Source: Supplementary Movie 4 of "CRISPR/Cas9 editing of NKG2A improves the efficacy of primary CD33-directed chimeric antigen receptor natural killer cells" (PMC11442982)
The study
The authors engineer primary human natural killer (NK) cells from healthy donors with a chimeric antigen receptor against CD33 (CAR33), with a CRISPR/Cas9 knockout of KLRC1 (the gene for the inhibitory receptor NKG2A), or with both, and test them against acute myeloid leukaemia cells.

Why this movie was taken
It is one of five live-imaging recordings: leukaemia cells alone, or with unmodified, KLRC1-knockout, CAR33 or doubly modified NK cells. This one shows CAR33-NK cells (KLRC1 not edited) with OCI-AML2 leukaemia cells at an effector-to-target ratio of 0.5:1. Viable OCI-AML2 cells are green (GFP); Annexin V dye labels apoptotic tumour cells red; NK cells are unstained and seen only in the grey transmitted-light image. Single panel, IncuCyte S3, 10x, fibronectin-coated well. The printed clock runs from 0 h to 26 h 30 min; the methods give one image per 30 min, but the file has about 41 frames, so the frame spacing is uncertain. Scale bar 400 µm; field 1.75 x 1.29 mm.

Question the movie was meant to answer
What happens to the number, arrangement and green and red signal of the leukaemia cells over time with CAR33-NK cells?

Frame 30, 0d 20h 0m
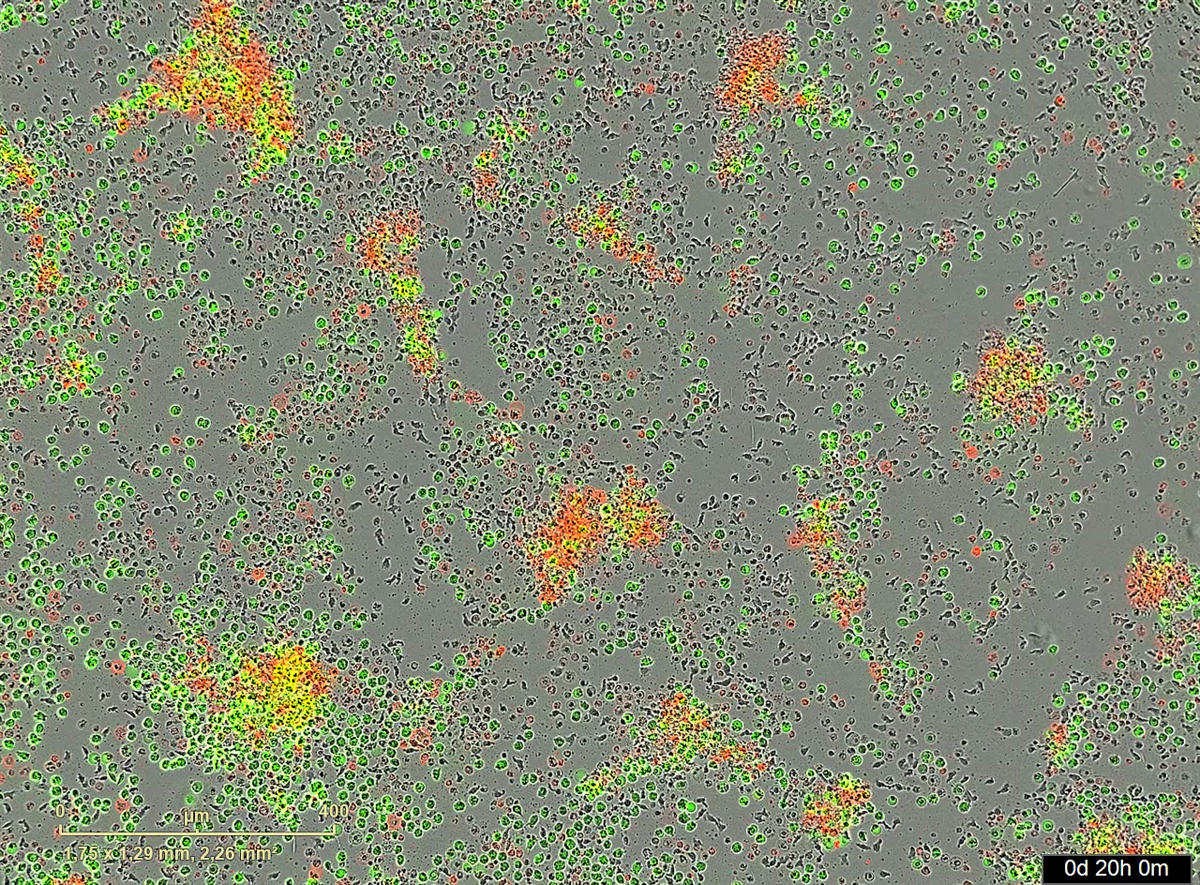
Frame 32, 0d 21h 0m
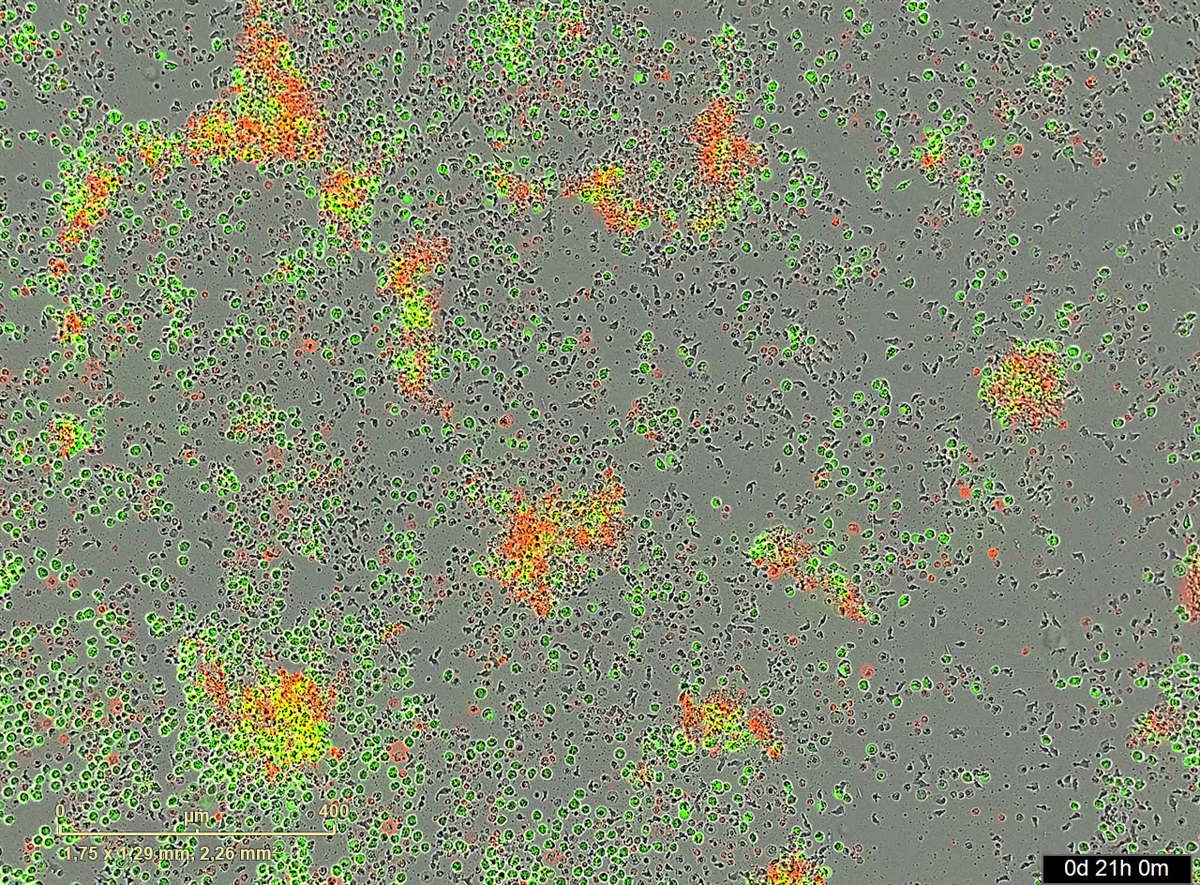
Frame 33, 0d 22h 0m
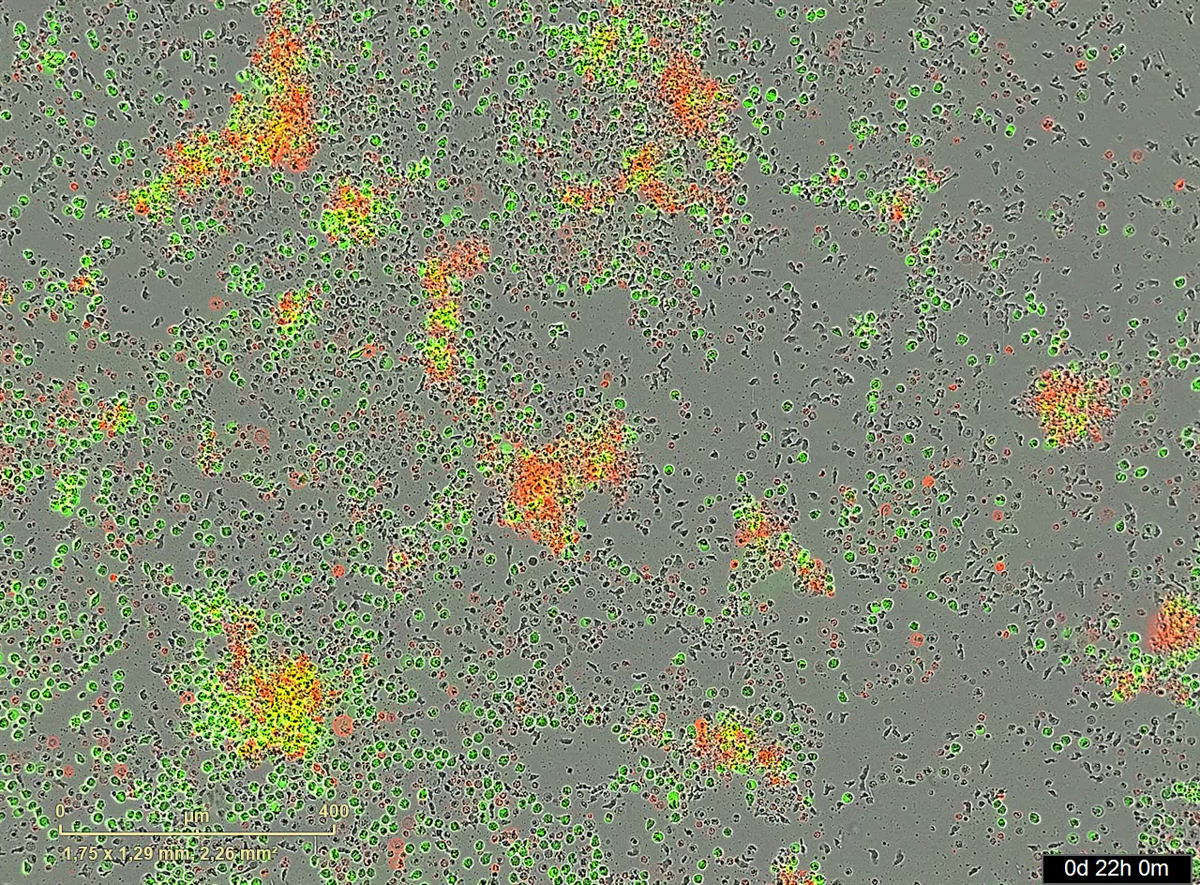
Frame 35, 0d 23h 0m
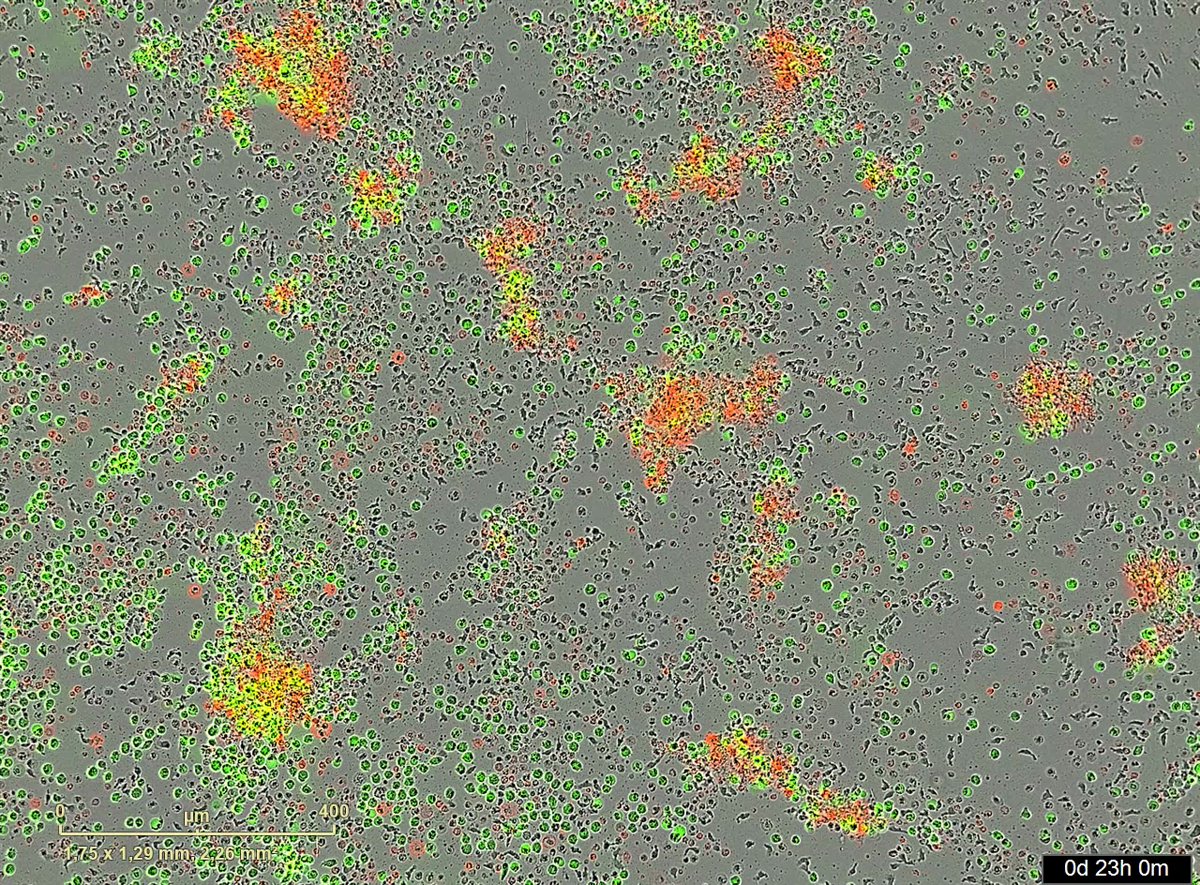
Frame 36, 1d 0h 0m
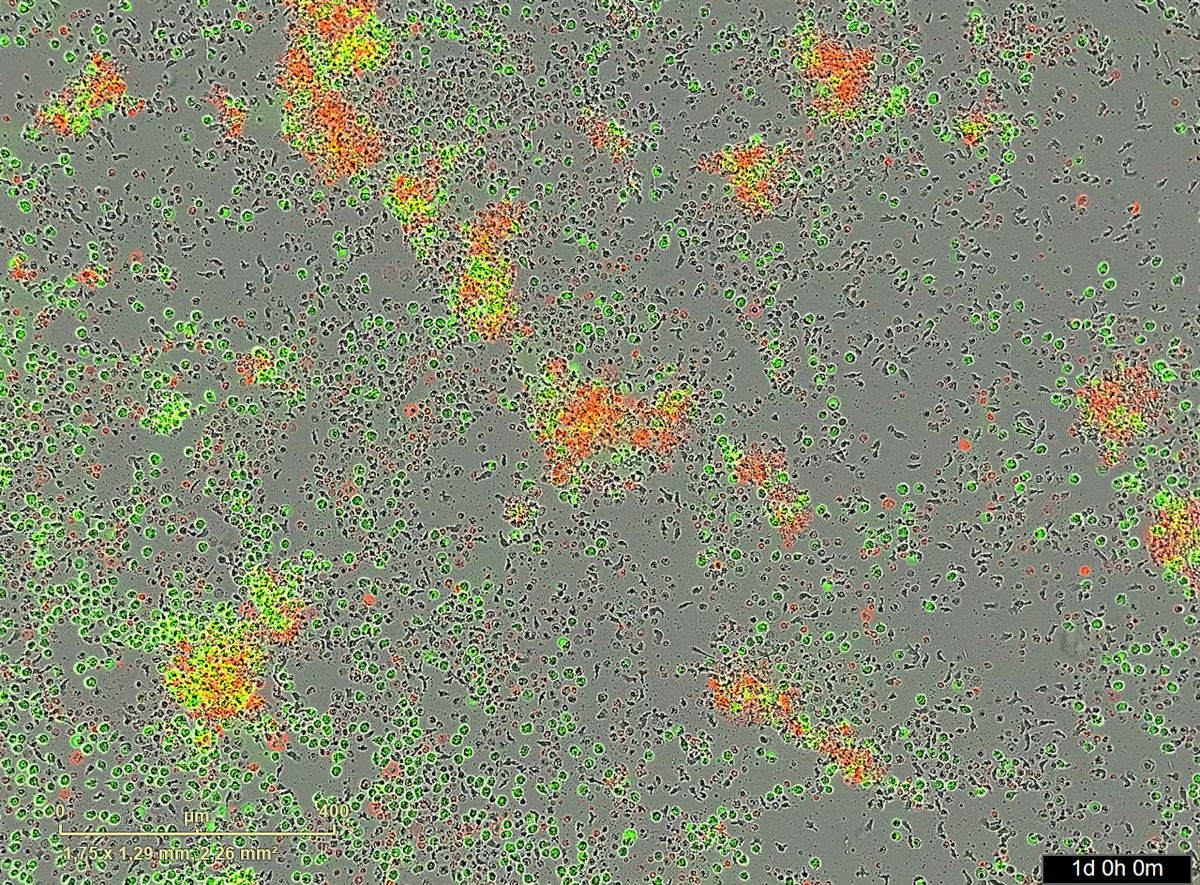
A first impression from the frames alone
Many round cells with little GFP accumulate among the presumed NK cells. Seen: from about 20 h the spaces between bodies fill with small to leukaemia-sized round cells showing little or no GFP and often only a faint Annexin V rim. They are far less obvious in the first hours, and the companion leukaemia-alone well does not show them evidently (earlier note). Inference: they may be leukaemia that leaked or lost GFP after sublethal or slow attack, rounded or dividing NK cells, or late corpses whose Annexin V has faded. If some are living leukaemia, the GFP count overstates clearance; if they are NK cells, the effector:target ratio is rising.

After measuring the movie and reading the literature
Dead leukaemia cells probably linger as faint ghosts
The round, colourless cells that build up late in the movie are probably leukaemia cells already killed by the NK cells, with their green protein leaked out and little or no death-dye signal left, but no single cell could be followed through that change.

Two limits come first. No cell was followed from green to colourless (0 cells), and no dye or second label identifies the colourless ones. What they are is inferred.

That they accumulate is seen. Round bodies with pale interior, dark centre and little GFP are scarce in frame 1 and plentiful by frames 30-41. A classifier working on the grey image called 153 at the start and 1237 at the end. In a held-out, group-hidden check, 3 of 32 early calls and 24 of 32 late calls were judged real, and 8 of 32 late "NK" calls were also ghosts. The true rise is thus steeper than the raw one, to very roughly 1000 bodies. It begins near 8-11 h, as green cells pass their peak.

They need NK cells to accumulate: the count rises in all three other co-culture movies and is flat, 72 to 79, in leukaemia alone. Unmodified NK cells give the smallest rise. There is one well per condition.

Most are probably killed leukaemia cells that have become leaky (about 75%). Among isolated late bodies matched for near-zero GFP, 257 of 1098 ghosts carry Annexin against 86 of 1184 NK-shaped cells; the difference has the same direction in all eight movie-by-period comparisons. Annexin-bright round bodies peak near frames 17-25 and decline while faint ones keep rising. Green balloons beside dark remnants look like intermediates.

Against this, 841 of those 1098 late ghosts show no Annexin above threshold, and such ghosts are somewhat darker than Annexin-bearing ones (89 v 98). They may be old corpses, but may include rounded or dead NK cells. The earlier apparent balance between ghosts gained and green cells lost did not survive the held-out check and is withdrawn. A minority of living GFP-low leukaemia cells is possible (5%), without positive support. NK-shaped calls rise from 657 to 1100 after frame 13, but misclassification could account for this; NK division is not shown.

Fig. 4 plots falling GFP and shows Annexin clusters, and the passages read do not discuss these bodies. The supplementary-figure PDF was not available. The likely process is known: sudden GFP loss with swelling in secondary necrosis of NALM6 cells attacked by T cells (PMC9043813), reporter leakage in NK necrotic killing (PMC8323222), and dying cells missed by Annexin V (PMC10563152). What remains is a caution, not a discovery: late red area probably understates cumulative death, and whether GFP loss equals death cell by cell is untested here.

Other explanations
Rounded, dividing or dead NK cells: about 12% for the majority. For: small dark round unlabelled cells exist in frame 1; 77% of late main ghosts lack Annexin and the negatives are darker. Against: compact NK-shaped cells are darker inside and 7% Annexin-positive; the pale ringed form was only 3/32 of early calls although NK cells were present.
NK growth raising the effector:target ratio: not established. NK-shaped calls rise 657 (frame 13) to 1100 (frame 41), but 8/32 late NK calls were judged ghosts and only 13/32 clearly NK-shaped, so the rise may be misclassification.
Living leukaemia without GFP: about 5% for the majority; a minority cannot be excluded. Against: washed-out interior, Annexin enrichment, no accumulation in the leukaemia-alone well.
Focus, debris or display artefact, or other: the remaining about 8%. Against: flat control, stable main background.

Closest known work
Nearest: PMC9043813 (opened, passages): CTL killing of GFP-RFP NALM6 leukaemia cells; primary necrosis = parallel loss of fluorescence; secondary necrosis = sudden GFP drop with increased volume. Same: killed leukaemia cells lose fluorescent protein. Differs: T cells, other leukaemia, single cells tracked, no Annexin in the passages read.
PMC8323222 (opened, passages): primary human NK cells kill MCF7 by a necrotic mode with large blebs and abrupt reporter leakage. Differs: epithelial targets, no CAR.
PMC4820656 (opened, passages): NK killing scored by loss of green calcein. Differs: small dye.
PMC10563152 (opened, passages): 70% of detected apoptosis events missed by Annexin V in lymphocyte-tumour time-lapses. Differs: melanoma.
PMC11442982: the source, opened.
Left as new: only the rough count of such bodies in these wells; no new biology shown.

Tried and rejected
First detector missed about half the faint ghosts in the inspected crop. Unsupervised clusters were mixed; clusters 4+8 rose 232 to 1303 in main, lead only. Drift-corrected following of 9 balloon-like candidates failed; only 11 detected in frames 25-36, too few for kinetics. Random tiles were not scored.
Withdrawn: the apparent match of 2141 ghosts gained to 2118 green cells lost. The confusion-matrix correction gives negative early counts, and the held-out check points to about 1200.
Annexin measure: green cells also read as red, even in leukaemia-alone (89% early), so display colour contaminates it; the later test therefore matched ghosts and NK-shaped cells for near-zero GFP. With that wider sample the late main share is 23%, lower than the 34% from the stricter class (663 objects).
The late green rise in the double-modified well (769 to 1276) was not used: its green background rises 138 to 145.

